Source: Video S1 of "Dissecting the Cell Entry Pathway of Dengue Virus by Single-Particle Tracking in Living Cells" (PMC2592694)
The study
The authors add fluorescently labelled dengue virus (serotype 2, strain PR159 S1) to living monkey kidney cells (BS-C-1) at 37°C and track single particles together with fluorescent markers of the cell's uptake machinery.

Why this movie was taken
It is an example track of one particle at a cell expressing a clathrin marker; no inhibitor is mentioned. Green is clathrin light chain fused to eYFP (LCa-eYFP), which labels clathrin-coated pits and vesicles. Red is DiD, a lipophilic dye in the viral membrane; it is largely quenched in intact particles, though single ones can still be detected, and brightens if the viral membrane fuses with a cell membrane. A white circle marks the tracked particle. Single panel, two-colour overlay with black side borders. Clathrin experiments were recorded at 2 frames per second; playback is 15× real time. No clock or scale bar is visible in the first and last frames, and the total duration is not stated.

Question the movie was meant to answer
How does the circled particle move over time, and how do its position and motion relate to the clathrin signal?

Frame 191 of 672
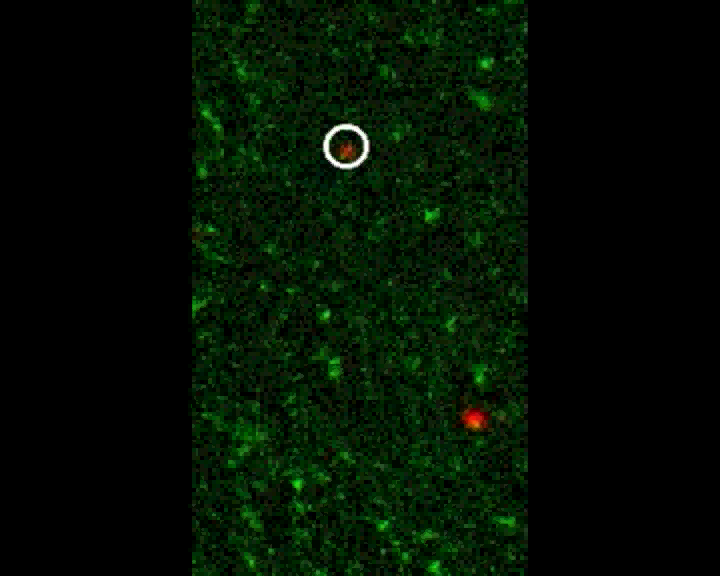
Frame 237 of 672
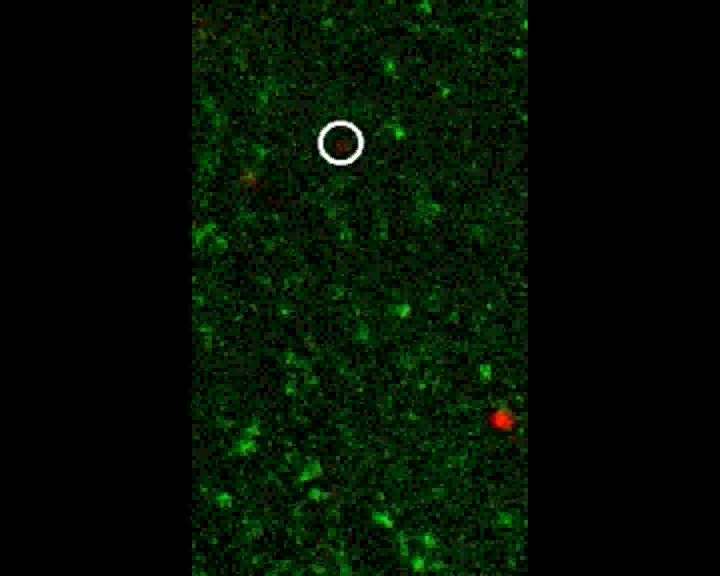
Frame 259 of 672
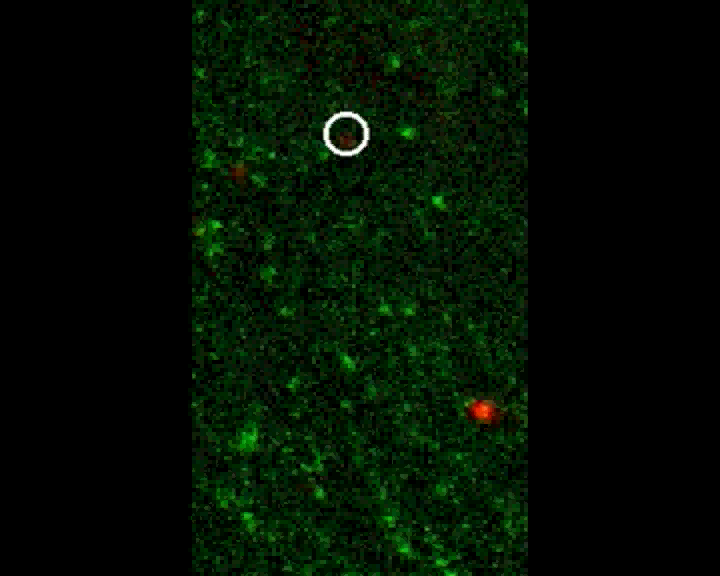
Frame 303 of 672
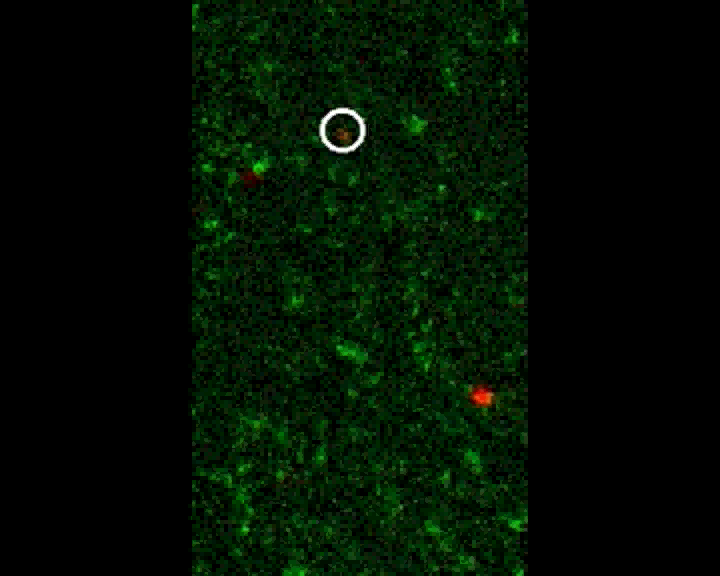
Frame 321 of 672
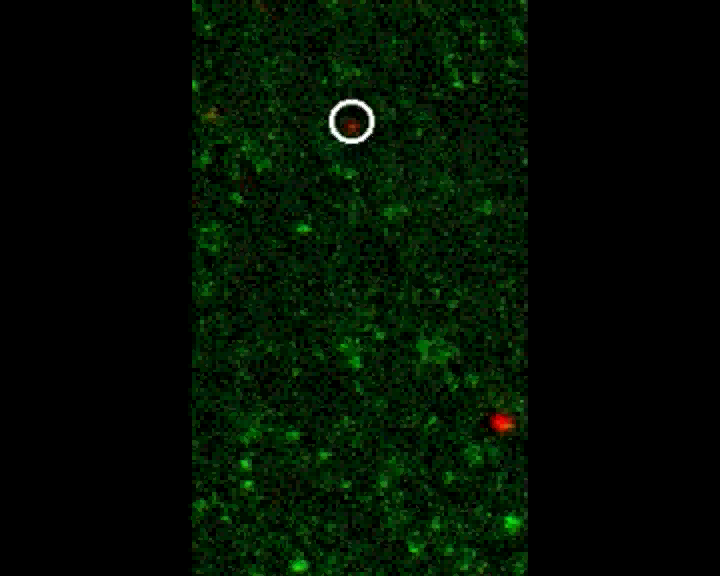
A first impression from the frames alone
Two successive separations from one DiD spot. Seen: as clathrin is lost, the tracked spot's DiD roughly halves and a second spot appears beside it (frames 192-211). The departing spot later resolves into two, one staying near the clathrin and one moving away (frames 307-321). Inference: two separations in one apparent lineage make a chance passer-by less comfortable as the explanation for both. They suggest either a small virion cluster coming apart step by step or a dye-bearing endosome dividing. The first would mean the particle held in the coat was not a single virion; the second would mean uptake had already happened.

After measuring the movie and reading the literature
A dengue spot parts once; second parting unproven
In one movie, a dengue spot loses about half its dye as its clathrin coat fades and a second moving spot emerges beside it, while the claimed second separation is no more than a faint trace that may be a video leftover.

One event, in the only clathrin movie, is described here. The tests that would settle its cause (two-colour virus, endosome and surface markers) cannot be run on this file.

Dengue particles wander over the cell surface, are caught by a clathrin pit, and lose the coat as they enter. The first reader saw the example particle come apart at coat loss and the departing piece then divide again. The first event is seen; the second is not established.

Until frame 193 the circled spot carries DiD (2040±73) and clathrin. By 201-207 its dye is 797±45 and clathrin is at background. A second spot shows at the ring's edge at 197, is clear at 201, and moves away in one continuous track, with no persistent spot approaching before. A bright neighbour did not dim. Only three other spots began away from the edge in the movie, so coincidence is unlikely (about 0.002, a rough estimate), though the ring hides part of any approach.

For the second event, one spot moves off at 301-315. The place it left reads 192 falling to 84-99, where a stationary half would read about 320. Freshly written pixels there are only slightly red (9.1±2.0 against 5.5), while real dim spots give 41-42. An equal division is excluded. The faint trace is probably old pixels kept by the codec, which leaves about 69% of blocks unchanged. That is inferred: random places are nearly as stale, and other vacated places leave no positive residue on average.

What parted? No dye was gained after the track began, and the departing spot steps like the particle before capture (11.7 against 13.9 px2 per second, overlapping intervals), while the remaining one hardly moves (0.16). This favours two particles travelling together, at about 45%. Against it, the spot was not wider before parting, the dye sum is at first only 70-74% and reaches 87-98% only by counting a later recovery, and the departing track has confined and directed stretches. Splitting after uptake stays open (about 30%). In S2 and S3 circled dye halves with no separation, so the loss alone proves nothing; 0 of 3 other movies repeat the event, and none could test it at coat loss.

The paper mentions no separation: Fig 2A ends before pit entry, and Fig 3D shows only an endosome splitting from a single virus spot. The likely cause is ordinary. The useful caution, for this one track, is that the circled "single particle" may be only part of what was captured.

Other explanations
1. Splitting after uptake (vesicle or endosome fission, or two virions sorted apart): about 30%. For: clathrin already gone, confined and directed stretches. Against: within seconds of coat loss, mobility like pre-capture. No marker to decide.
2. Chance arrival or passer-by under the ring, plus dimming of the circled spot: about 15%. For: circled DiD later recovers to about 1280-1370; DiD halves without separation in S2 and S3; a defocused passer-by appears at 63; the ring hides part of any approach; DiD and clathrin in the circle covary weakly (r=0.37). Against: no incoming track, and only three other spots began away from the edge (13, 187, 475), so expectation is about 0.002 for this place and time (my estimate from three births, ignoring brief visitors).
3. Dye or membrane fragment shed from one virion: about 8%. Its brightness matching the remainder for over 130 s counts against it.
4. First event as a codec artefact: about 2%.
Second event: codec residue or noise about 85%; faint remnant or passing object about 10%; true division of the departing particle about 5%.

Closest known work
PMC2592694 (opened), nearest: the same movie, with capture, coat growth and coat loss. Left as new: one DiD spot parting at coat loss, 1 event in 1 clathrin movie, and cause untested.
PMC6266293 (opened, passages): baculovirus caught by an existing pit, clathrin rises then falls, the same order of events; aggregates were filtered out of the stock for electron microscopy. No parting at coat loss in the passages read.
PMC3764215 (opened, passages): flavivirus particle tracking and fusion in small carrier vesicles; no parting in the passages read.
PMC2667253 (VSV) and PMC2790617 (HCV): listing only, not opened. Seven searches, not exhaustive.

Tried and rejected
Two-step lineage: not supported, because an equal-sized remaining spot is excluded. My first claim that stale blocks prove the second event an artefact was narrowed: random sites are nearly as stale, and other vacated sites leave no positive residue on average. Residue at 231-241: its stale fraction is also within the random range, and fresh red at 239 was 23.9 (random 95% level 13.4; the moving spot is close by), so it is not clean support. Dye halving as proof of splitting: rejected (S2, S3). Joining at frame 63: no gain (2337±78 to 2253±41). Bleaching at 195: the bright particle holds. Spot width before parting: no difference. Automatic neighbour search in S3 and S7 was dominated by permanent neighbours.

